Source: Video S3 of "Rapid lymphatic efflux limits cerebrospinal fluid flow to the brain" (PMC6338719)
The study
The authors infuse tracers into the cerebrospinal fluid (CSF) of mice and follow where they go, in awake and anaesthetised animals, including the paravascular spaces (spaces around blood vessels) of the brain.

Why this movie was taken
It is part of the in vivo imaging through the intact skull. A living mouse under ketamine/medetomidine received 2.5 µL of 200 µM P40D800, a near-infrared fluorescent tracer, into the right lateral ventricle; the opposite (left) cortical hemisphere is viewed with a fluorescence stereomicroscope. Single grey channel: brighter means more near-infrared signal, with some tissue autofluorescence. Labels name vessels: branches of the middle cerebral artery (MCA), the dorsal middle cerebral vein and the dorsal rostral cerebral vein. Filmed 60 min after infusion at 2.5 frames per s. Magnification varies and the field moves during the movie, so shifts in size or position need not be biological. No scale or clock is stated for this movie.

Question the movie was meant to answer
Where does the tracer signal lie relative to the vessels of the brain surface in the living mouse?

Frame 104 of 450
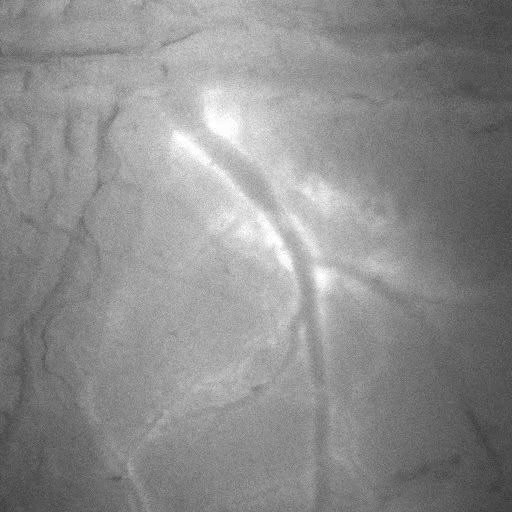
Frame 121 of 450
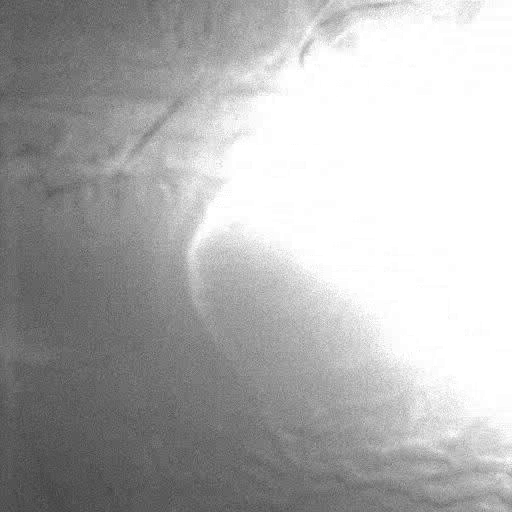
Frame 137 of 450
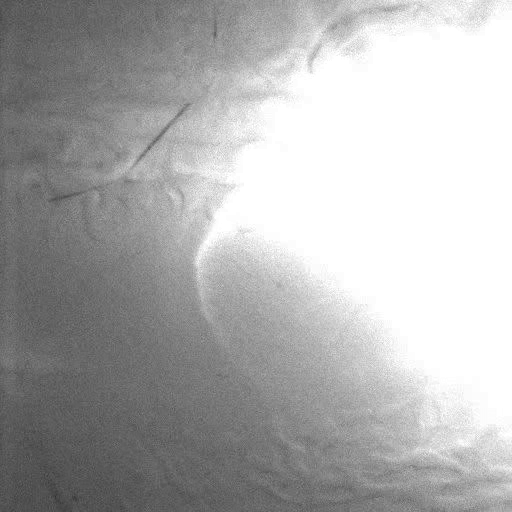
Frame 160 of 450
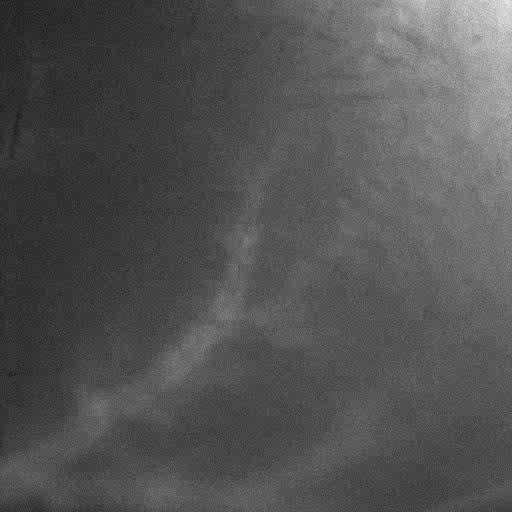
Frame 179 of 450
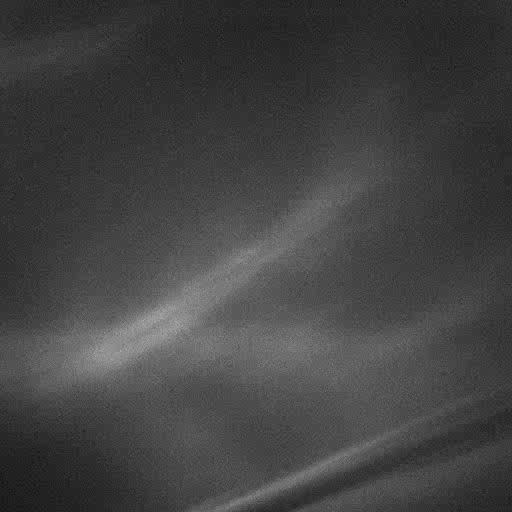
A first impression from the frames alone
Arterial and venous tracer follow opposite gradients across the same cortex. Seen: MCA sleeves are brightest at the lateral trunk and first fork and fade toward the midline. Perivenous tracer is weakest at the vein's lateral tip and straight stretch and brightest toward the midline (frames 77-104, 308, 437-450). Inference: a single front moving in from the MCA base would not easily give the venous maximum at the far end. The vein may be fed from a midline CSF pool, may collect tracer downstream on an exit path, or may lie in a space that widens medially. The movie shows no direction. Cortical glow also rises medially and could inflate apparent brightness.

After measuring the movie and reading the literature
Brain-surface vein sleeve is brightest near the midline
An hour after a dye entered the brain's fluid, the coating around one large surface vein was brightest near the midline while the neighbouring artery's coating faded in that direction, but a second vein in the same mouse showed no such gradient, and the movies cannot say which way the dye travelled along the vein.

What cannot be settled comes first. No movie follows the labelled middle vein over time, so the source and direction of its tracer are untested. The substitute, a rostral vein in time-lapse S2, gave no firm direction.

The first reader saw arterial sleeves fading toward the midline while the sleeve of the dorsal middle cerebral vein brightened toward it. The arterial half holds for the one branch profiled: background-corrected contrast falls from 57-92 grey levels at the trunk to 18 at its medial tip, although medial glow rises. The venous half holds in part. In the best medial view the sleeve stands 30-63 levels above background through most of the medial stretch and 12-16 laterally. The profile has two bright stretches with a dip between, and its fall is significant in 2 of 4 image stacks. The dorsal rostral vein in the same movie has no medial gradient and is relatively brighter laterally. So the pattern is seen in 1 of 2 veins, and should not be stated for veins in general.

The reader argued that one front from the MCA base would not easily put the venous maximum at the far end. S2 shows a vein whose medial half ends brighter (gain 5-8) than its lateral part (1-3), after the proximal artery has filled. Its middle passes a fixed level at 41.8 min and its medial end at 50.8 min. Once each trace is scaled to its final gain, the half-rise times are 44.0-46.2 min with overlapping intervals. The lag may therefore be only amplitude. S2 neither supports a midline feed nor excludes one.

My best explanation, at about 45 %, is artery-to-vein crossing plus a deeper space beside the wider medial vein. Crossing is the authors' own statement for these veins, and Fig. S2 shows it ex vivo. Width is a seen fact for this vein, but its role is inference: contrast follows width in 1 of 4 middle-vein stacks and not in the rostral vein. I tried to show venous maxima at MCA crossings and could not separate them from the twigs.

A midline pool, downstream collection and optics remain open. S7 shows a midline sleeve separated from MCA twigs, but after death and around an unidentified vessel. S4 before death shows no clear venous sleeve.

The nearest opened paper reports labelled pial veins near or crossing arteries, and venous spaces that scale with vein size; modelling predicts late perivenous arrival. What is left as new is one unmeasured bright medial stretch. Fixed-field imaging of the middle vein from infusion, with an arterial marker, would decide.

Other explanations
1. Midline or parasagittal CSF pool feeds the medial end (about 20 %). For: brightest stretch lies near the midline, with feathery patches beside it (1, 9). S7 has a sleeve attached to a bright midline (26-30 grey levels) with a gap (3) before the MCA twigs (30). Against: the visible medial end of the S2 vein does not lead in absolute rise, and shows no lead when scaled (38); a caudal vein in S2 stayed unlabelled (30). That S2 vein leaves the field before the midline. S7 is post-mortem and its vessel may be an anterior cerebral artery branch.
2. Tracer collects downstream near the sinus on an exit path (about 15 %). For: sleeve ends bright and abruptly before the midline band (9); a scaled S2 rise that is simultaneous is allowed by it. Against: no evidence of flow; bone or sinus could cut off the view.
3. Optical effect as the whole cause (about 15 %): ventricle glow (12), focus, skull thickness. For: 2 of 4 stacks and the rostral vein show no significant fall (34). Against: 30-63 levels above local background medially (20).
4. Medial patches are ACA-fed arterial sleeves beside the vein (about 5 %). No arterial marker; untested.

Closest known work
Nearest: PMC11291892 (opened in passages). Two-photon in mice: 24 of 24 pial arteries and 16 of 26 pial veins labelled; labelled veins generally lay near arterial PVS or crossed arteries; venous PVS size grows with vein size. Same: patchy venous label tied to arteries, size scaling. Differs: no profile along one vein.
PMC8352970 (opened in passages): model; periarterial tracer rises after 5-20 min, perivenous after 30-45 min from geometry alone. Same order as S2; no gradient within a vein.
PMC6338719 (source, opened in passages): artery-to-vein spread for these veins; no profile.
PMC6969040 (abstract only): human parasagittal dura efflux; analogy for rival 2.
Left as new: only the bright medial stretch of one vein against a fading artery.

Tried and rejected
Narrow background windows (14) fell on bright medial patches; replaced in 20 and 34. Sleeve minus lumen rejected as sole measure: wider veins cast deeper shadows. One bin in frames 304-312 (position 220) is a failed lumen fit. First rostral path missed the vein (30) and was redrawn by eye for 34. S2 absolute-threshold lag rejected as evidence of direction after the scaled test (38). Claim of venous maxima at MCA crossings withdrawn: near-minus-far values (38) are contaminated by the twigs. Equal half-rise also means S2 does not exclude a midline feed. Ten literature searches (21-23, 27-29, 35-37 and the first in 21-23) matched titles and abstracts only; none gave a lateral-to-medial perivenous profile.

